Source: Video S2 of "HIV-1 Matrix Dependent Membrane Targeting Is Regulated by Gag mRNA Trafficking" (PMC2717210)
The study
Gag is the HIV-1 structural polyprotein, many copies of which assemble into virus particles. The authors express Gag in human cells from mRNAs that leave the nucleus by different export pathways, either the native viral Rev pathway or the hepatitis B virus post-transcriptional regulatory element (PRE), and compare where Gag goes, how it assembles and how it buds.

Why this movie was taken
It shows the PRE-dependent construct; a companion movie (Video S1) shows the Rev-dependent one. Live human 293T cells were transfected with PRE-dependent HIV-1 Gag fused to GFP. Green reports the total Gag-GFP population. Only one fluorophore is described; the paper does not explain any yellow, which may be display saturation. Single panel, spinning disc confocal; Z sections are overlaid into one extended-focus image per time point. One frame every 20 min, 46 frames; the printed clock runs from 0 to about 15 h. Filming began 6 h after transfection according to the caption (8 h in the methods). No scale is given.

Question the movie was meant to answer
How is Gag-GFP distributed in the cells, and does its level or distribution change over time?

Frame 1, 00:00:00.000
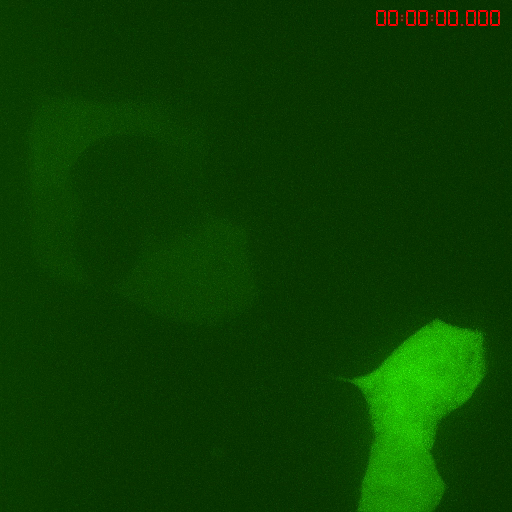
Gag is made on free cytosolic ribosomes and normally travels to the inner face of the plasma membrane. There its myristoylated matrix domain binds PI(4,5)P2-rich lipid, its capsid and nucleocapsid domains drive multimerisation with RNA, and ESCRT proteins release the bud. The unspliced gag mRNA would ordinarily be held in the nucleus. HIV-1 solves this with Rev and the CRM1 exporter, whereas here the hepatitis B PRE carries the transcript out by another route. The experiment asks whether Gag-GFP made from that mRNA accumulates, and whether it moves from a soluble pool to membrane or assembly sites.

At this point, some 6 to 8 h after transfection, the 293T cells are already translating Gag, but very unequally, probably because they took up different plasmid doses or began expressing at different times. One strongly expressing cell, or two in contact, is filled almost evenly with Gag-GFP, including a thin process, with no bright rim or distinct puncta. Most Gag therefore looks dispersed as monomers or small oligomers, although overlaid Z sections could hide a weak membrane pool. Much fainter Gag-GFP surrounds a large rounded dark area in the other group, which may be an excluded nucleus or an unlabelled neighbour.

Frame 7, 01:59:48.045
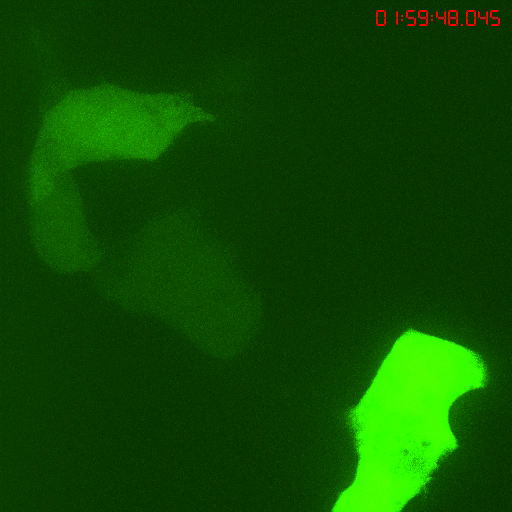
The 293T cells are making Gag-GFP faster than they lose it, so the PRE-exported mRNA is evidently being translated well. In the strongest expressers the main display channel saturates within the first hour, but its weaker component still grades brightness and shows the climb continuing, to roughly 2.5 times the starting value by two hours. It also shows Gag-GFP brightest in the thick interior and dimming toward the edge, so no strong membrane rim is hidden there. The small dark spots are probably vesicles or vacuoles that exclude Gag. The upper cell of the fainter group brightens about fourfold, mostly in the second hour, while its lower neighbour gains only about half, which suggests each cell has its own onset or plasmid dose.

Gag-GFP remains smooth in bright and dim cells alike, without puncta. Probably most is still unassembled, either below the concentration that favours multimerisation or poorly targeted to membrane.

The dark area changes shape as separate Gag-positive cells move around it, so it is probably unlabelled neighbours or a gap, not a nucleus. The bright cell retracts its thin process and remodels its edge, so it is still motile.

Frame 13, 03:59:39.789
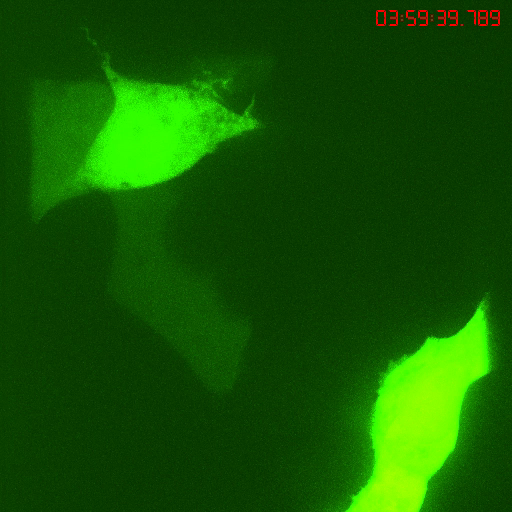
Gag-GFP keeps accumulating in both bright groups. The strongest expresser stays well ahead and about doubles again, while the upper cell gains about 2.5-fold, quickening moderately from about 02:40 and saturating its centre by 03:40. One likely explanation is that more transfected DNA became active, or that PRE-exported mRNA built up and was translated faster. The upper cell's footprint shrinks by only about 15% at most, so thickening can explain little of this and new Gag is the better account. The overlaid sections could still hide a Gag-free nucleus in its bright core. The thinner periphery looks mottled, with small dark gaps that are probably vesicles excluding cytosolic Gag. A sharp internal border in the strongest expresser fits two overlapping cells.

The upper cell's edge now bears irregular, Gag-positive threads, possibly filopodia or retraction fibres. They show up well for such thin structures, so some Gag may be on their membrane, but cytosolic filling could explain this too. Neither bright cell has a continuous bright rim or clear assembly puncta, even where the main signal is saturated.

The adjoining dim cell spreads into a flat sheet between 03:00 and 03:20, while the lowest cell elongates and stays faint.

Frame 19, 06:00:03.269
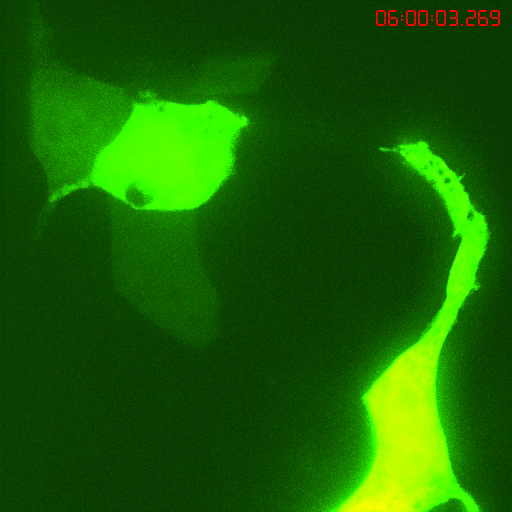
Gag-GFP keeps accumulating in the two brightest groups, while their dim neighbours gain only about a third, so the large differences in expression persist. The strongest expresser approaches the very top of the display range by 06:00. The upper cell rises by about 70% with almost the same footprint, which points to new Gag rather than compaction, although it loses most of its edge threads and draws in its pointed end. Its periphery is still mottled with small Gag-poor spots beneath the saturation. At about 05:20 a round Gag-poor bay indents its lower edge, and by 06:00 Gag-filled cytoplasm encloses it. That could be an infolding of the surface sealing into a large vacuole, or an existing vacuole moving inward.

The strongest expresser narrows at its free end, then between 05:20 and 06:00 shows a long, curved, Gag-filled arm with small dark vacuoles. An isolated Gag-positive patch precedes it, with haze between, so the arm may have extended above the imaged sections and then settled; the field edge also cuts off part of this cell. A seam across it at 05:40 leaves a second cell making contact possible.

Bright and dim cells alike remain smooth and dimmest at their edges, without a rim or puncta, which still suggests dispersed Gag.

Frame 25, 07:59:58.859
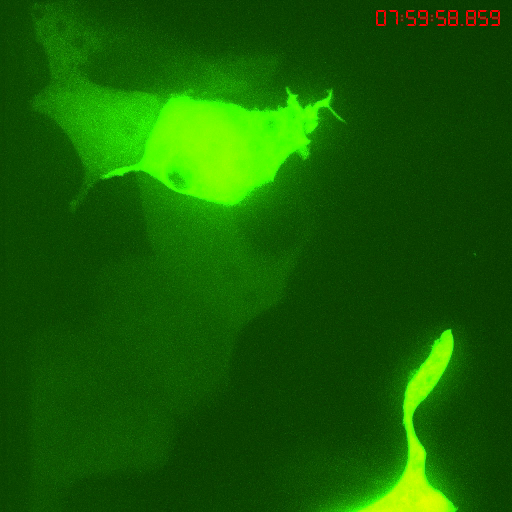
Gag-GFP output is spreading to more of the 293T cells. The upper cell shifts to the more saturated shade, its left neighbour brightens modestly, and from about 07:20 a broad, very faint sheet emerges below them. That sheet is probably one or more flat cells whose PRE-exported mRNA has only now yielded detectable Gag, although cells spreading into view could contribute. The dim cells remain smooth, with dark vesicle-like gaps but no rim or puncta, so rising Gag has not visibly moved to membrane.

Heavy Gag expression has not stopped motility. The upper cell ruffles at its leading side at 06:20, withdraws by 07:00, then re-extends branched threads from 07:20 while trailing a tail, as actin-driven migration would produce. The strongest expresser retracts its arm, fastest between 06:40 and 07:00, then more slowly. Haze bridging the arm at 06:40 suggests it lifted out of the imaged sections. A pinched neck still allows a second cell.

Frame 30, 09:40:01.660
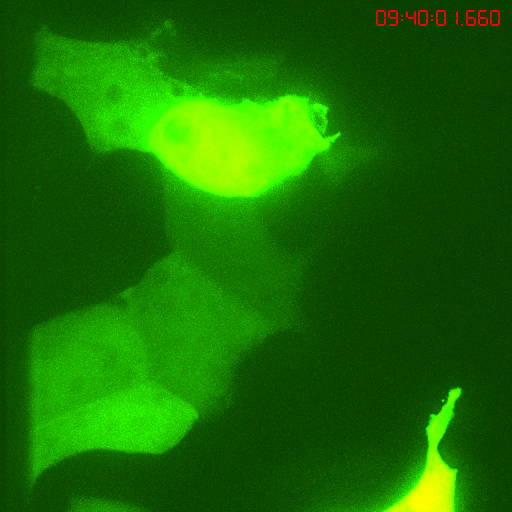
The late-expressing 293T cells are now building up Gag-GFP quickly. What looked like one faint sheet proves to be at least three adjoining cells. They rise almost in step, gaining speed from about 08:20, and are still nearly equal at 09:20; then the lowest pulls sharply ahead by 09:40. Such lockstep would fit sister cells that inherited similar plasmid loads, although no division was seen here, and the later divergence shows each has its own output. The lowest cell's outline changes little, so its jump is probably new Gag rather than thickening. Another weakly labelled cell edges in below from about 08:40. Gag-GFP stays smooth in all of them, without puncta or a bright rim at free edges, so accumulation still precedes any visible assembly.

The upper cell keeps gaining Gag-GFP at a steady pace without a rim. It withdraws its trailing tail by 09:00 while its front keeps remodelling. Its Gag-poor compartment shifts inward and becomes larger and paler, probably a vacuole with Gag-filled cytoplasm above or below it.

The strongest expresser's arm shortens until 09:00, then re-extends, ragged, with tiny specks beside it that could be membrane fragments or vesicles; virus particles cannot be identified. Its neck widened at 08:20, making a second cell less likely.

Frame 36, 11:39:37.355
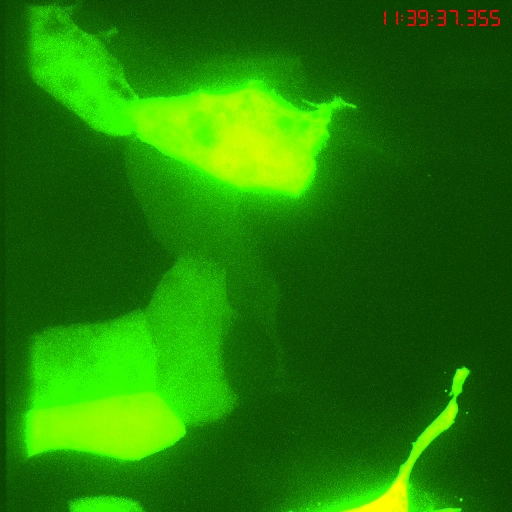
The late-expressing 293T cells are now catching up with the early ones. The lowest of the cluster saturates at its centre by 10:00 and throughout by 10:20, then goes on brightening at a steady pace while keeping much the same outline. This supports sustained translation of PRE-exported mRNA rather than thickening. Its upper neighbour rises until about 10:20 and then levels off, so its synthesis may have fallen into balance with loss or spreading; glow or overlap from the lowest cell may exaggerate its brightness near their border. The third cell brightens modestly as it narrows, so compaction may contribute, and the faintest sheet barely gains. Sharp borders between unequal neighbours suggest that Gag-GFP is not being shared freely. Bright and dim cells still show no puncta or rim, and even the lowest cell is dimmer toward its edge, so Gag probably remains mostly dispersed.

The upper cell's left neighbour also brightens, rounding by 10:20 and then elongating, with vacuole-like gaps near their contact. The upper cell broadens after 11:00 and keeps its large Gag-poor compartment alongside several smaller ones in its front. The strongest expresser's arm thins and lengthens as its body withdraws. Nearby specks could be shed fragments or vesicles, but virus release cannot be established.

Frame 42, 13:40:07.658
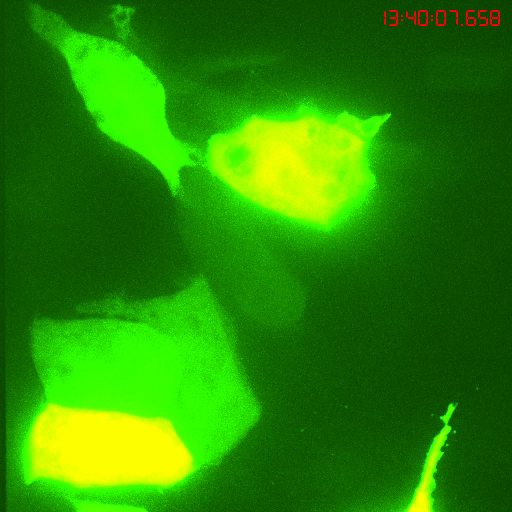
The 293T cells are still adding Gag-GFP, and synthesis rather than cell shape now looks like the main cause. The cluster's lowest cell about doubles and reaches the top of the display by about 13:20 while its footprint widens, and the third cell brightens while spreading; both are opposite to what compaction would do. Overlap with its upper neighbour probably adds signal where the third cell's border blurs. That upper neighbour, flat for a while, rises again from about 12:20. The upper cell's left neighbour saturates through most of its body by about 13:00. Gag remains smooth inside the cells, without puncta or a rim, so rising concentration alone has not produced visible assembly.

The upper cell extends a ragged front until 13:00, then pulls it in while its body advances away from the left neighbour. Their contact narrows and by 13:40 is reduced to thin strands, probably retraction fibres or remnants of adhesion. Its Gag-poor compartment persists, still consistent with a vacuole.

The strongest expresser's body keeps withdrawing, and its knobbly arm shortens after 13:00. From about 12:40 around ten Gag-positive specks appear outside the cells, some well away from the arm. They might be membrane fragments, vesicles or released Gag particles, and cannot be called virus.

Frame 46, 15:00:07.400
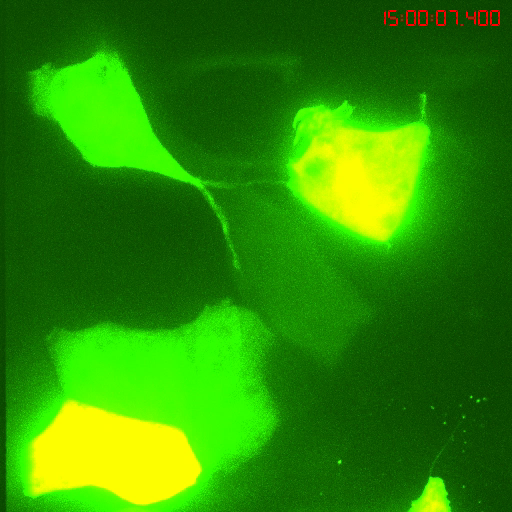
The 293T cells end the movie full of Gag-GFP, but with no visible shift to assembly sites. The upper cell is still gaining. The cluster's upper and third cells have nearly levelled off, and their border blurs as they overlap; the lowest is beyond the display range, so any further gain there is unreadable. The faintest sheet stays dim while shifting and extending, so expression remains unequal. Cells whose brightness can be read are dimmest at their edges and show neither a rim nor persistent puncta. Over about 15 h, PRE-exported mRNA has supported abundant synthesis of apparently dispersed Gag, although overlaid sections could hide a weak membrane pool.

The upper cell and its left neighbour move apart, drawing their contact into one long strand, probably a retraction fibre or membrane tether. The neighbour also pulls out a trailing process, while the upper cell keeps ruffling and throws up a looped, Gag-lined fold at 14:20.

The strongest expresser's arm thins to a thread and mostly retracts by 15:00, while the specks outside the cells increase to about twenty. Some lie where the arm's tip had just been, which fits membrane remnants. Few of the others hold their place for 20 min, so they are not simply a fixed trail, and vesicles or released Gag particles remain possible.

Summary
HIV-1 Gag is translated in the cytosol and normally moves to the inner plasma membrane, where it multimerises and buds. Here the PRE carries gag-GFP mRNA out of the nucleus in place of Rev. At 0 h one or two 293T cells were already strongly Gag-positive and others barely so. The strongest expresser saturated the main display channel within about 1 h, but a weaker component of the display shows it climbing to about 06:00. The upper cell rose from the start, saturated at its centre by 03:40 and kept gaining almost steadily to 15:00 at a nearly constant footprint. A faint group appeared from about 07:20 and rose in step until 09:20, when its lowest cell pulled ahead, reaching the top of the display by 13:20. Its upper neighbour levelled off between about 10:20 and 12:00. The upper cell's left neighbour largely saturated by about 13:00, while one sheet stayed dim to 15:00. Synthesis therefore outpaced loss in most cells, with cell-specific onset and rate, probably reflecting plasmid dose or timing. Gag filled the cells smoothly, apart from vacuole-like gaps. The cells kept ruffling, extending and retracting, so high Gag did not stop motility.

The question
Largely answered. Gag-GFP level clearly rises, at different times in different cells (compare 00:00, 03:59, 07:59, 11:39 and 15:00), although display values give only approximate fold changes. Distribution is diffuse throughout: bright and dim cells are brightest in their thick interior and dimmest at the edge, without a continuous rim or persistent puncta, even at up to eight times the strongest cell's starting brightness. I saw no shift to membrane or assembly sites by 15:00. The Rev-dependent companion, Video S1, looks very different: bright puncta surround and overlie its cells from its first frame. The same spot search finds about 65 there at the start and about 200 or more from 03:00 to 13:20, but none here in the frames sampled to 03:00. Puncta would therefore have been seen here if present in such numbers. The contrast fits an effect of the mRNA's export route on Gag assembly, and other work links Rev and CRM1 to Gag translation and assembly efficiency (PMC4829213), but two fields of view with unknown relative brightness cannot establish it. Overlaid Z sections could hide weak membrane Gag, and diffuse signal cannot exclude small oligomers. The late specks outside the cells are the main ambiguity.

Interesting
First, Gag-positive specks outside the cells rise from a few at 11:39 to about ten by 12:40 and about twenty at 15:00. Some mark the retracted arm's tip, but others lie well away from it and few hold their place between frames. They could be retraction debris, migrasome-like vesicles or Gag particles released late. I am confident of the increase, not of their identity. Membrane dye, tetraspanin labelling and correlative electron microscopy, with a GFP-only control, would help.

Second, neighbouring cells switch on hours apart, yet the three cells of the late group rise in lockstep for about two hours before diverging. The staggering could reflect plasmid dose, delayed DNA entry into the nucleus (perhaps at mitosis) or mRNA build-up; the lockstep might mean sister cells sharing plasmid. The pattern is clear, its cause unknown. Tracking lineage before expression, with a PRE-independent reporter and mRNA imaging, would separate these.

Third, the upper cell's large Gag-poor compartment begins at about 05:20 as a bay in its lower edge, is enclosed by 06:00 and persists to 15:00, moving within the cell. It is probably a vacuole, perhaps sealed from the surface, though expression or transfection stress could also cause it. No nucleus-sized Gag-poor area appears, so a nucleus may be hidden by overlying cytoplasm or contain Gag. My confidence is moderate. DNA and endolysosomal dyes and a fluid-phase tracer, with mock and GFP-only controls, would test this.

